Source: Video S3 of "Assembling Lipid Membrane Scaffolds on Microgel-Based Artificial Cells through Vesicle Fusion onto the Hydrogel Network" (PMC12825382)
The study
The authors make cell-sized alginate hydrogel beads (about 100 µm) in a microfluidic device, incubate them with lipid vesicles about 120 nm across, and test how the lipid associates with the gel and what properties it gives. There are no living cells in this movie.

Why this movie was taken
It follows one hydrogel bead kept in a solution of DOTAP:DOPE vesicles (a positively charged lipid and a fusion-promoting lipid, 1:1). Yellow is the fluorescent lipid label, by the methods rhodamine-PE at 0.3 mol %, so it reports where vesicle lipid is; the alginate itself is not described as labelled here. Single panel, confocal fluorescence (by the methods, Zeiss LSM700, 40× objective). The printed clock runs from 00:00:00 to 08:00:00 (8 h); 49 frames, so about 10 min apart if evenly spaced. How long after vesicle addition the clock starts is not stated. Scale bar 20 µm.

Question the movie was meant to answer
During 8 h in vesicle solution, do the location and brightness of the lipid signal on the bead change, and does the bead's size change?

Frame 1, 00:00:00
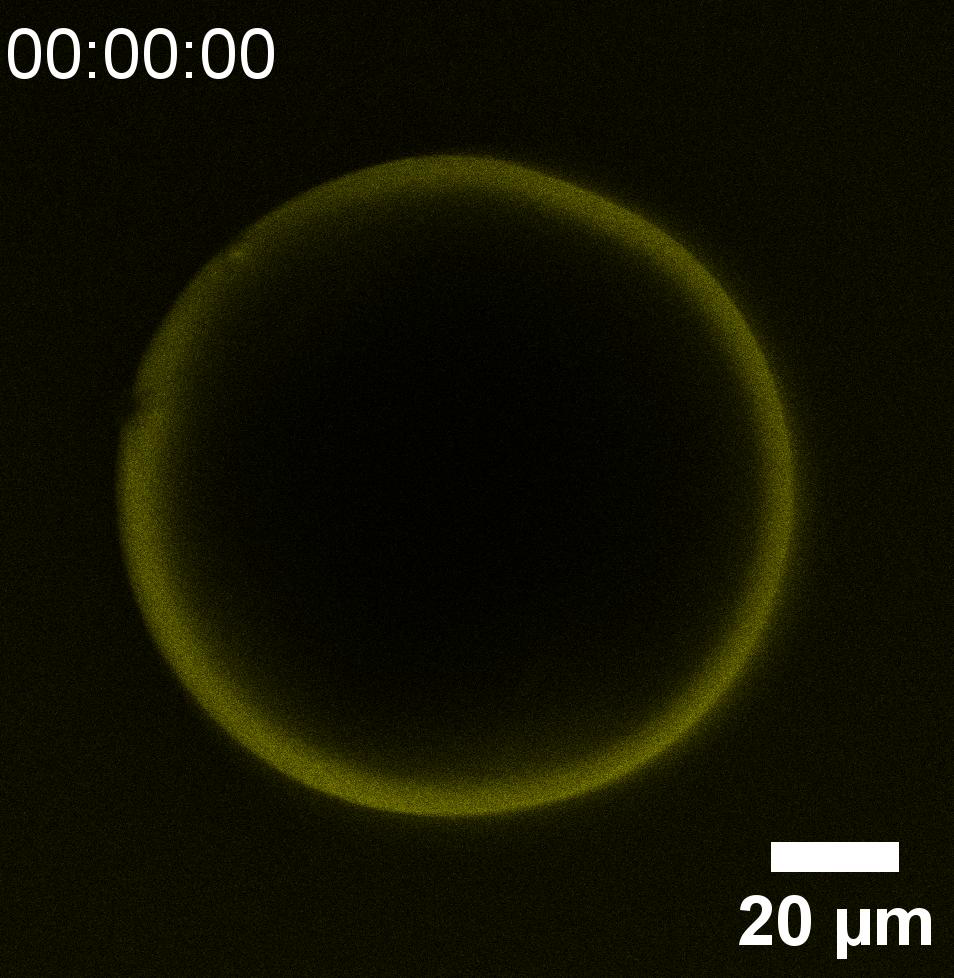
The system is a cell-sized alginate bead bathed in lipid vesicles, an artificial cell being given a lipid coat. Alginate is a negatively charged polysaccharide whose chains are usually held together by divalent ions such as calcium. DOTAP is positively charged, so vesicles should stick to the gel electrostatically, while DOPE favours non-bilayer shapes and makes membranes more prone to fuse or rupture. Alginate meshes are typically around ten nanometres, so intact 120 nm vesicles should be largely kept out. The movie asks whether lipid stays at the surface, builds up or moves inward, and whether neutralising the gel's charge changes its swelling and therefore its size.

Lipid has already collected at the bead's periphery when the clock starts, so this is not a true time zero. The rhodamine-PE signal forms a nearly continuous shell around a bead about 105 µm across, much brighter than the surrounding solution, while the core is darker even than that solution, as expected if the gel excludes vesicles. The shell is several micrometres thick and fades inward, far more than one bilayer; lipid may have entered the outer gel, or optical blur may broaden a thinner coat. It is uneven, with a small notch on one side, probably a surface defect.

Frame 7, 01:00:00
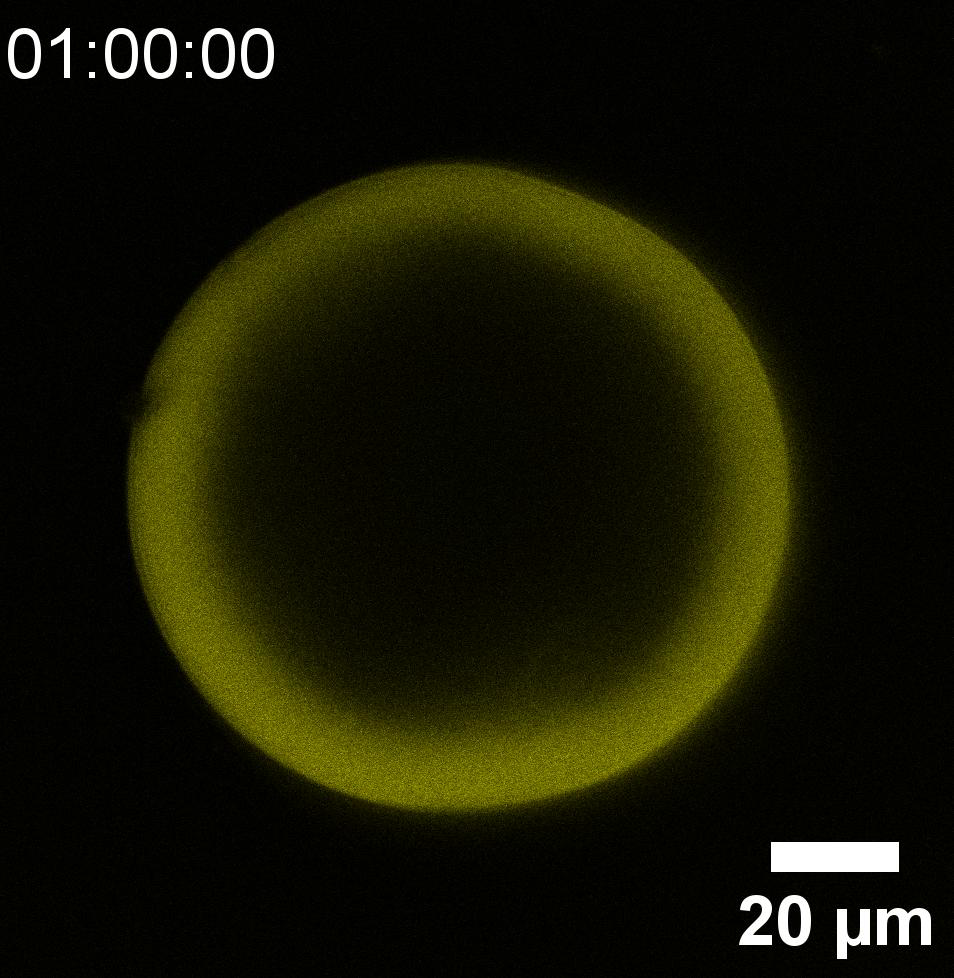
Lipid is moving into the gel as well as coating it, so the earlier suggestion that blur might explain the thick shell is no longer enough. The rhodamine-PE layer widens inward from about 6 to 12 µm, while its outer edge stays sharp and its inner front stays gradual, as expected if incoming lipid binds alginate carboxylates on its way in. The layer's peak brightens by about 30%, nearly all within the first 40 min. The front also moves fastest early, which fits diffusion slowed by binding or a falling supply. Vesicles may rupture and spread lipid along the chains, or the outer mesh may admit them whole; the label cannot distinguish these.

The surrounding solution darkens about fourfold and is nearly empty by the end of the hour, just as the outer gel stops brightening. This is consistent with vesicles being depleted by beads, though bleaching or settling could contribute. The core brightens a little and is now brighter than the solution; that could be sparse lipid or light from loaded gel above and below.

The bead shrinks by just over 2% in diameter, from about 105 to 102 µm, fastest at the start. DOTAP probably neutralises alginate charge, releasing counterions and lowering the swelling pressure; in other polyelectrolyte gels, exchange of counterions for large opposite charges shrinks the network (PMC7558656).

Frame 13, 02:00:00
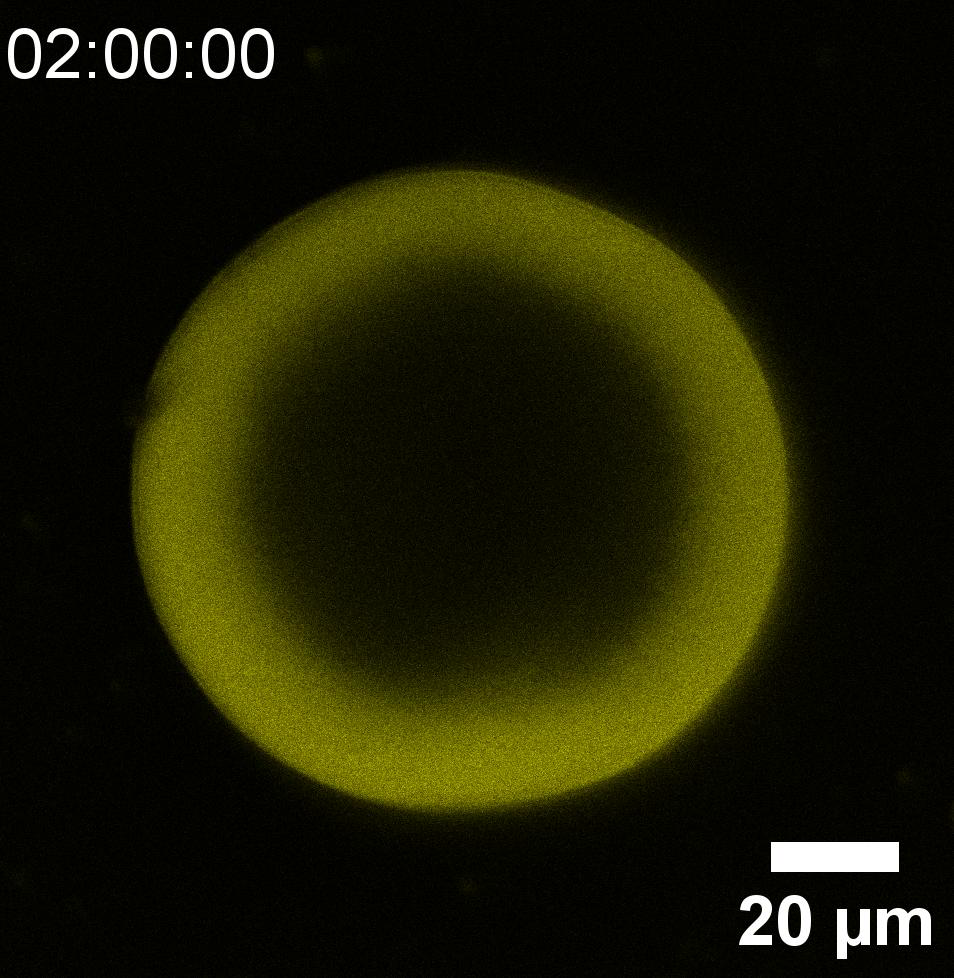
Lipid keeps loading the gel from the outside in, with binding sites probably filling progressively deeper. The rhodamine-PE layer thickens from about 12 to 16 µm, and the outer gel, which had stopped brightening late in the previous hour, brightens again by about an eighth, so it is not yet full. Shrinkage is far too small to account for this widening, so the bead is still gaining lipid even though the surrounding solution looks nearly empty: vesicles are probably captured about as fast as they arrive. Some lipid must also pass through the outer gel, or hop between sites, to reach free alginate. The front advances more slowly than over the first hour as a whole and stays gradual. The core brightens but stays below a tenth of the outer gel's signal. Lipid reaches 2–3 µm deeper on the brighter side than opposite, suggesting uneven supply or gel density.

The bead contracts by only about another 1%, to roughly 101 µm, still consistent with charge neutralisation, though the movie does not measure charge. Faint specks now appear in the solution and may be vesicle aggregates.

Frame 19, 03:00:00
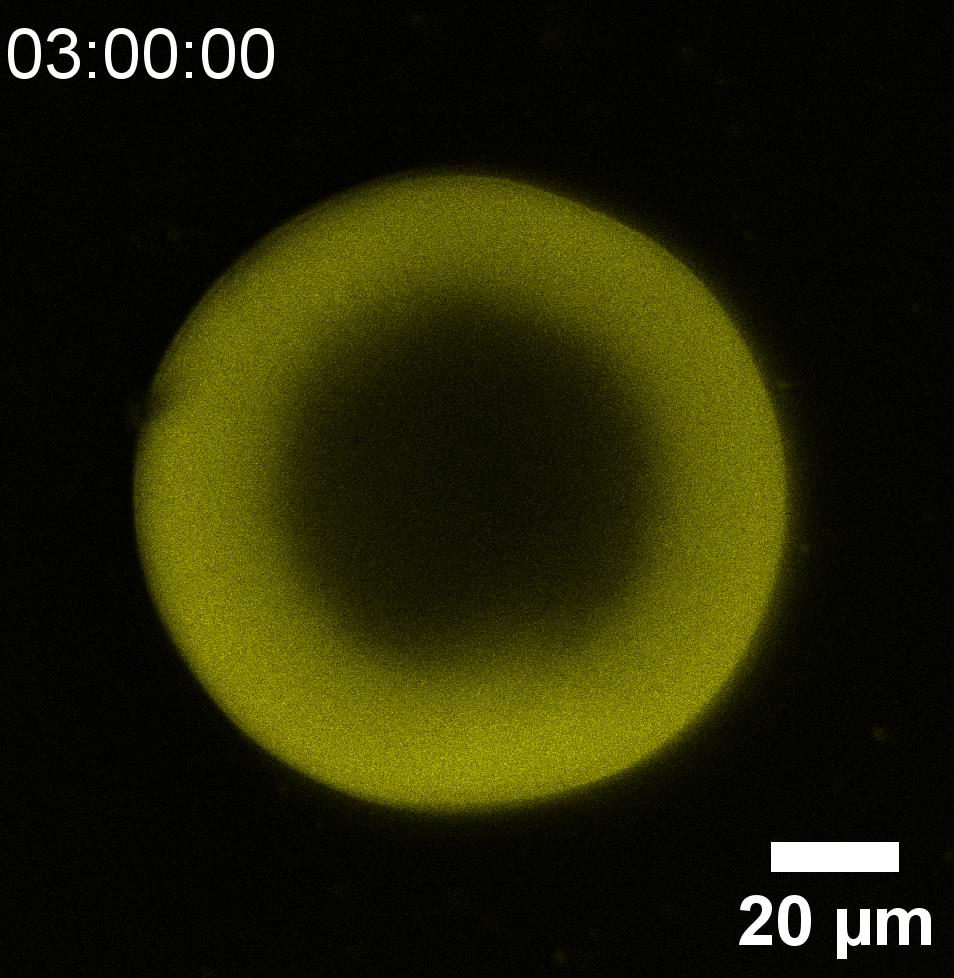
The bead is still taking up lipid, and the newly loaded gel lies mainly at the inner front. The rhodamine-PE layer widens steadily from about 16 to 20 µm, narrowing the lipid-poor core from roughly 70 to 60 µm across, while the outer gel brightens by about a tenth. The front advances about as fast as in the previous hour and spreads out only a little, which favours lipid filling binding sites over lipid diffusing freely through the gel. Deeper shells of a sphere hold less gel, but the gel already loaded is still brightening, so summed over a spherical bead the lipid signal rises by about as much as in the previous hour: net uptake has not clearly slowed.

The core brightens by more than half and is now several times brighter than the surrounding solution. A little lipid may be running ahead of the front, but light from the loaded gel above and below the focal plane could also explain it.

The bead shrinks by a further 1%, to about 100 µm, and stays smooth. This fits gradual tightening as more alginate charge is neutralised, without visible collapse.

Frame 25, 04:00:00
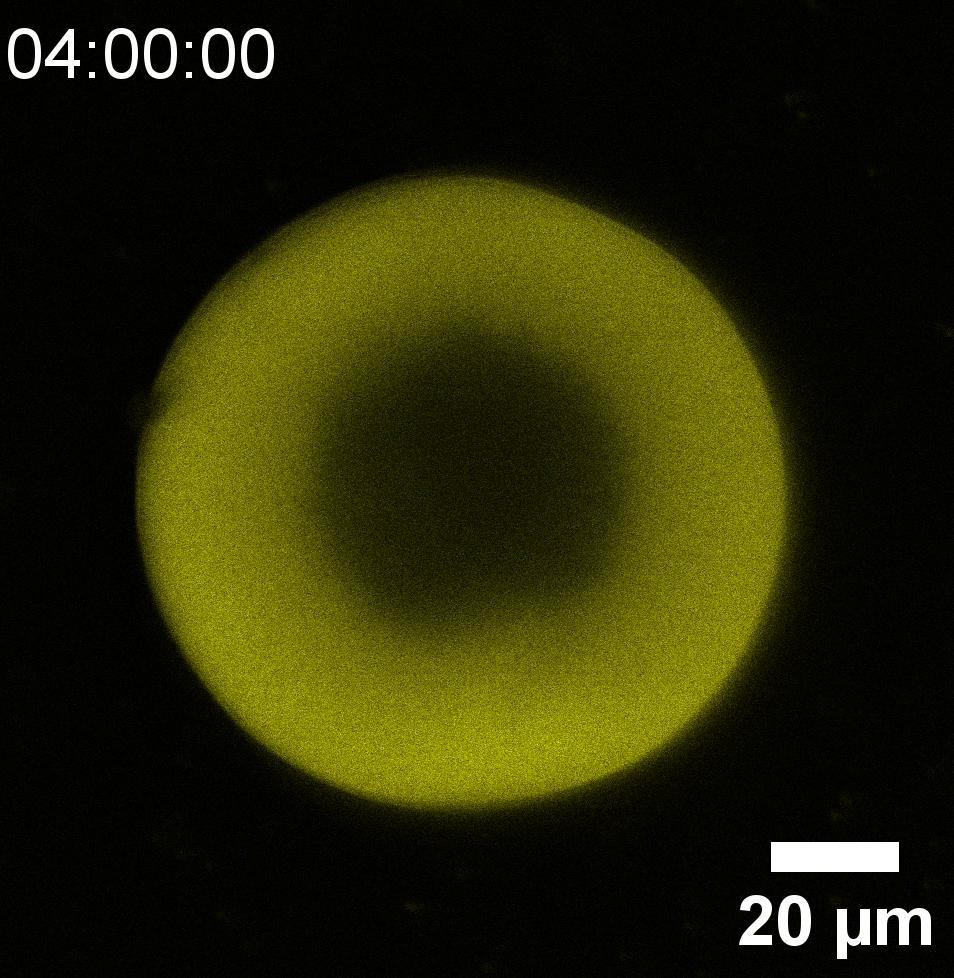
The bead keeps loading inward, and most of the gel in this plane now holds lipid. The rhodamine-PE layer thickens from about 20 to 24–25 µm at a steady pace, shrinking the lipid-poor core from roughly 60 to 50 µm across, while the outer gel brightens by only about 6%. Most new lipid is therefore probably crossing gel that is nearly full for these conditions and binding at the inner front. If the bead is spherical, the core now makes up only about an eighth of its volume. Holding this front speed despite a longer path is plausible because each deeper shell has fewer sites to fill.

The layer remains thicker on the brighter side, and the core keeps an indentation there, suggesting a lasting local difference in gel structure or lipid supply. The core brightens by about half, to nearly a fifth of the outer gel's signal. That could be lipid ahead of the front, though out-of-focus light should also grow as gel above and below fills.

Bead diameter falls by less than 1%, to about 99–100 µm. Contraction has nearly stopped although loading continues, so shrinkage is not simply proportional to lipid uptake; the cross-linked network may be resisting further compaction.

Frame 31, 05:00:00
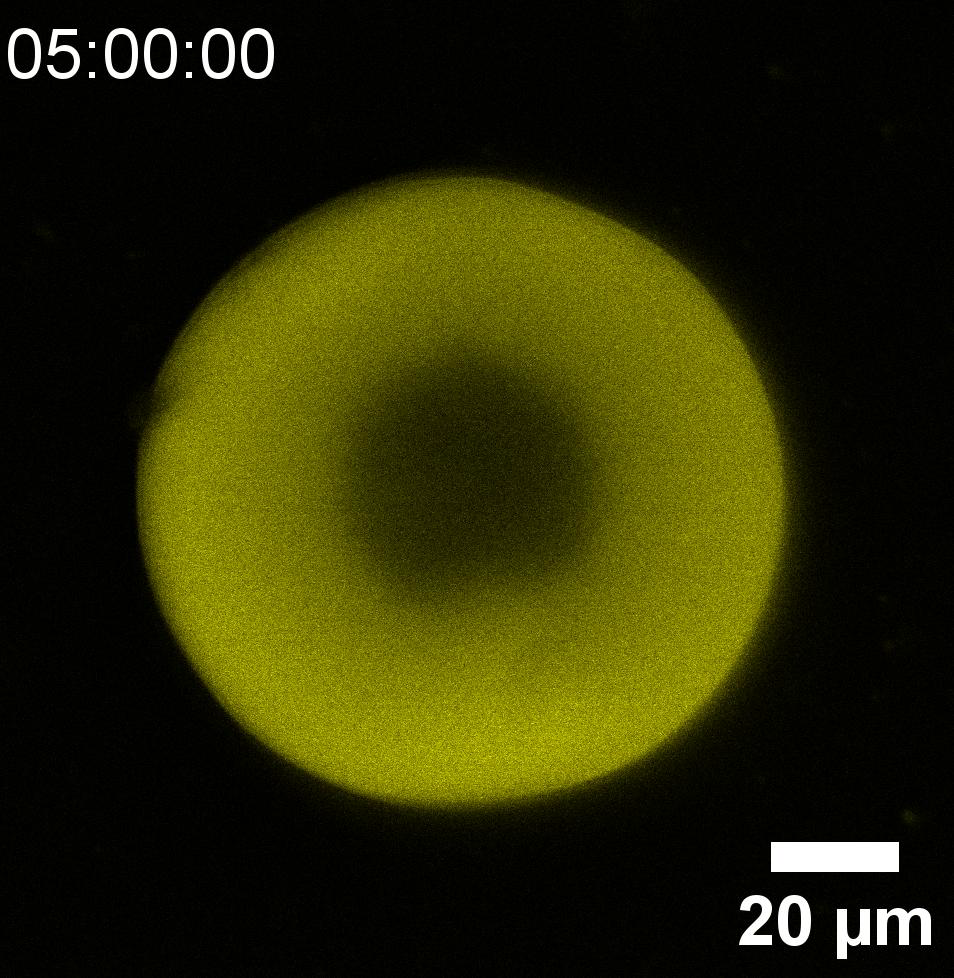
The bead continues to fill from the outside in, and its lipid-poor core is now a small remnant. Over the hour the rhodamine-PE layer thickens steadily from about 25 to 29 µm, narrowing the core from roughly 50 to 41 µm across, while the outer gel brightens by only about 5%. That supports outer gel near its capacity under these conditions, with lipid passing through it to bind deeper alginate. In a sphere, the core would fall from about an eighth to about a fourteenth of the bead's volume. The volume newly loaded is roughly two-thirds that of the previous hour, so net uptake is probably falling even though the front nearly keeps its pace.

The core brightens by almost half, to about a quarter of the outer gel's signal, and does so fairly evenly. This could be sparse lipid ahead of the front, or stray light from loaded gel closing in above and below. Its indentation persists, so the local difference in loading has not evened out.

Bead diameter falls by less than half a percent, to about 99 µm, so filling the interior adds little further contraction.

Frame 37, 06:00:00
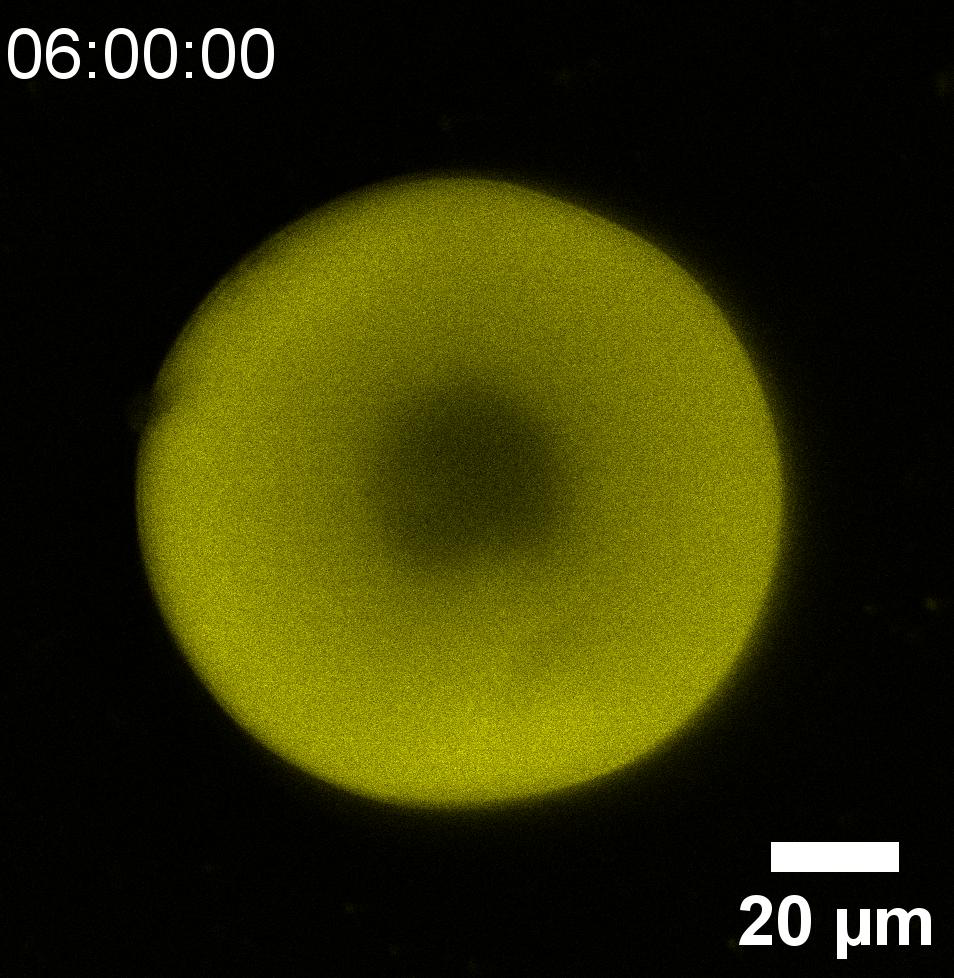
The front of bound lipid keeps closing on the bead's centre. The rhodamine-PE layer thickens from about 29 to 33 µm, and the lipid-poor core narrows from roughly 41 to 32 µm across, which is only 3–4% of the volume of a spherical bead. The outer gel brightens by only about 4%, so most new lipid still seems to pass through it to deeper alginate. The loaded gel also dims gradually toward the front, so inner sites are probably less full than outer ones, unless light is lost within the bead.

The nearly steady pace, about 4–5 µm per hour, fits diffusion through filled gel to a binding front. In a sphere, the longer path and shrinking front area nearly cancel at mid-depth, and the front should speed up near the centre unless vesicle supply falls.

The core brightens by about a third, to a third of the outer gel's signal, and its indentation softens, so lipid may be running ahead of the front, though stray light from the surrounding gel remains possible. It stays off-centre, away from the brighter side, so loading is still uneven.

Bead diameter, about 99 µm, falls by only about 0.2%: contraction has effectively ended while filling continues.

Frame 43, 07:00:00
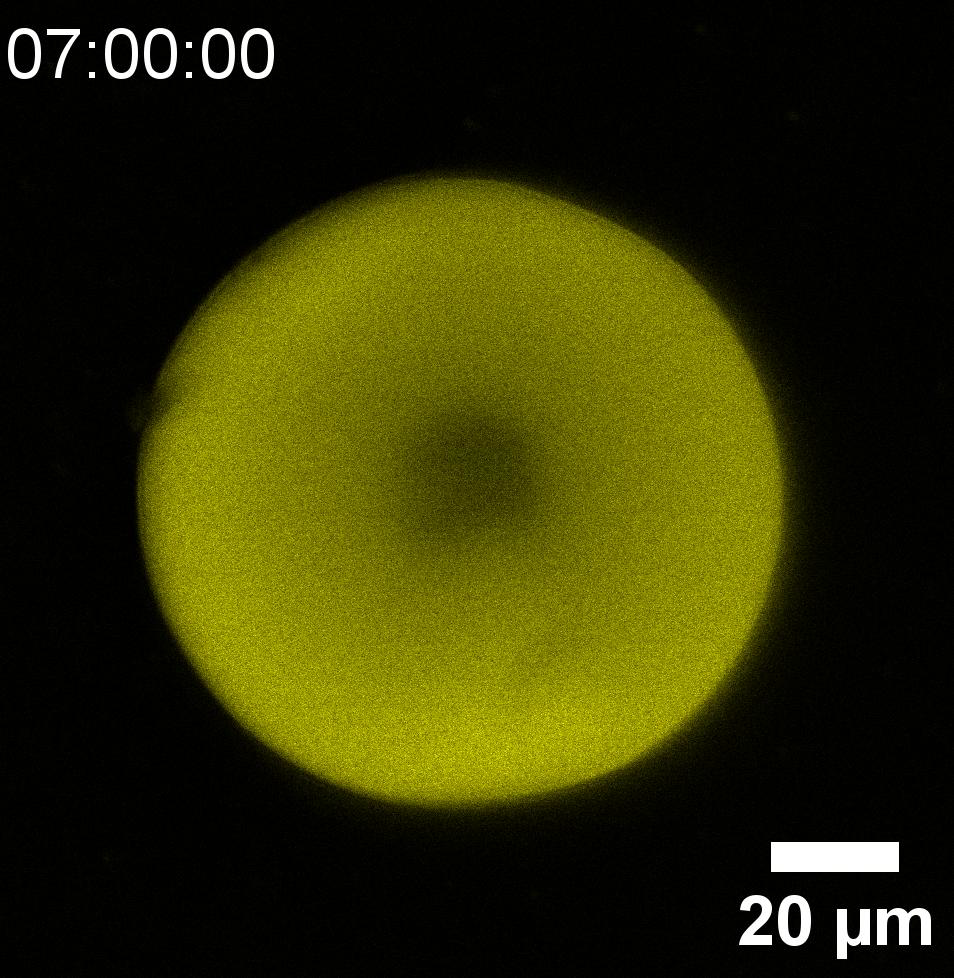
The last lipid-poor gel is being filled, at roughly the same pace or slightly slower. The rhodamine-PE layer thickens gradually from about 33 to 38 µm, narrowing the core from roughly 32 to 23 µm across, about 1% of the volume of a spherical bead. The speed-up I expected near the centre is not visible. Falling vesicle supply could offset the shrinking front, consistent with the nearly dark solution, but a diffuse boundary makes small changes in speed hard to measure.

The core brightens by another third and its contrast with the surrounding gel weakens. Some lipid has probably reached the centre ahead of full loading, although stray light from gel above and below still cannot be excluded. The core's indentation has largely smoothed out, but it remains off-centre, and the brighter side stays about 30% brighter than the opposite one. That steady ratio could mean a lasting difference in binding capacity, or uneven optics; it does not by itself show that lipid is firmly bound.

The outer gel brightens by only 2–3% and the bead holds its size at about 99 µm, so the remaining uptake is too small to compact the network measurably.

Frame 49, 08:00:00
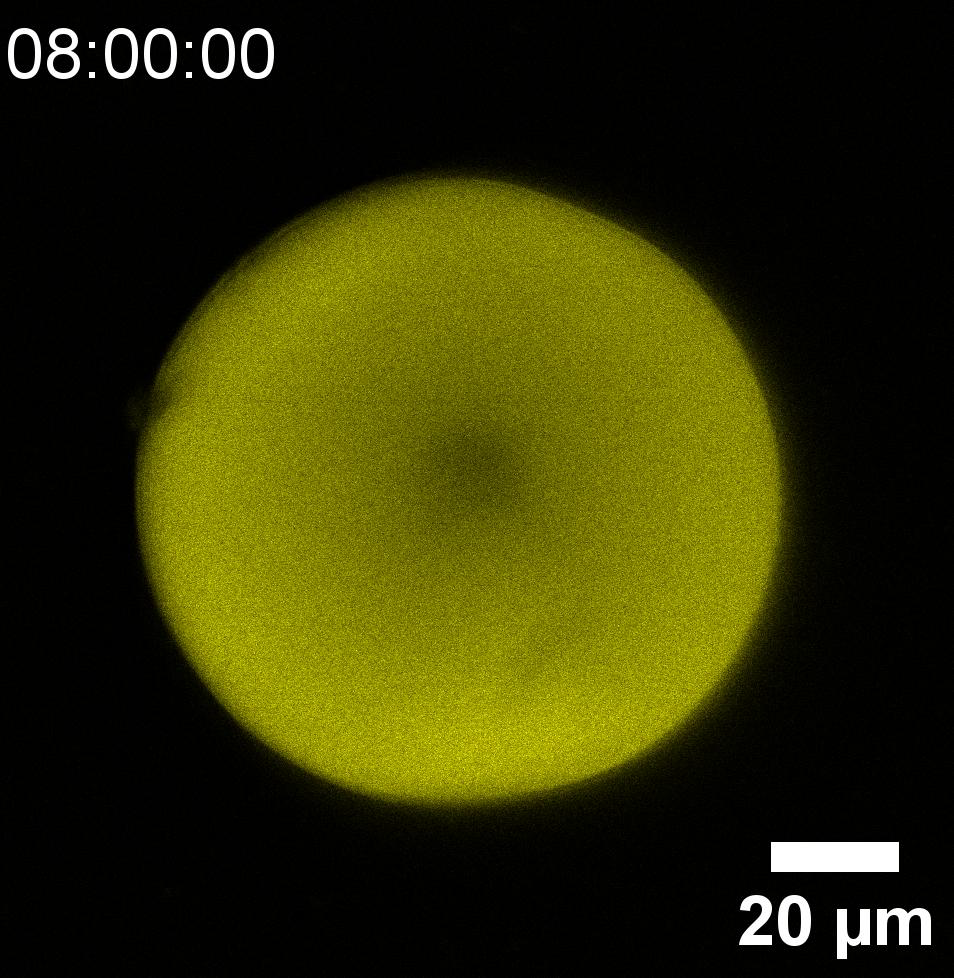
The bead is now loaded with lipid almost to its centre, though not evenly. The lipid-poor core narrows gradually from about 23 to 17 µm across, about half a percent of the volume of a spherical bead, and brightens to over half the outer gel's signal, leaving only a blurred dip. Lipid has probably reached the centre, with stray light still possibly adding to the signal there.

The loaded gel still dims gently from rim to core. Inner sites may be only partly filled as vesicles run low, or light may be lost within the bead. The outer gel barely brightens this hour, the solution is at its dimmest and the specks have gone, so supply is probably almost exhausted. The brighter side persists, from a lasting difference in capacity or from uneven optics.

Over 8 h, lipid has gone from a peripheral shell to nearly the whole gel, with no distinct bright rim to suggest a separate surface membrane. The bead is unchanged this hour at about 99 µm, roughly 6% narrower than at the start; it shrank mostly early, consistent with charge neutralisation tightening the gel.

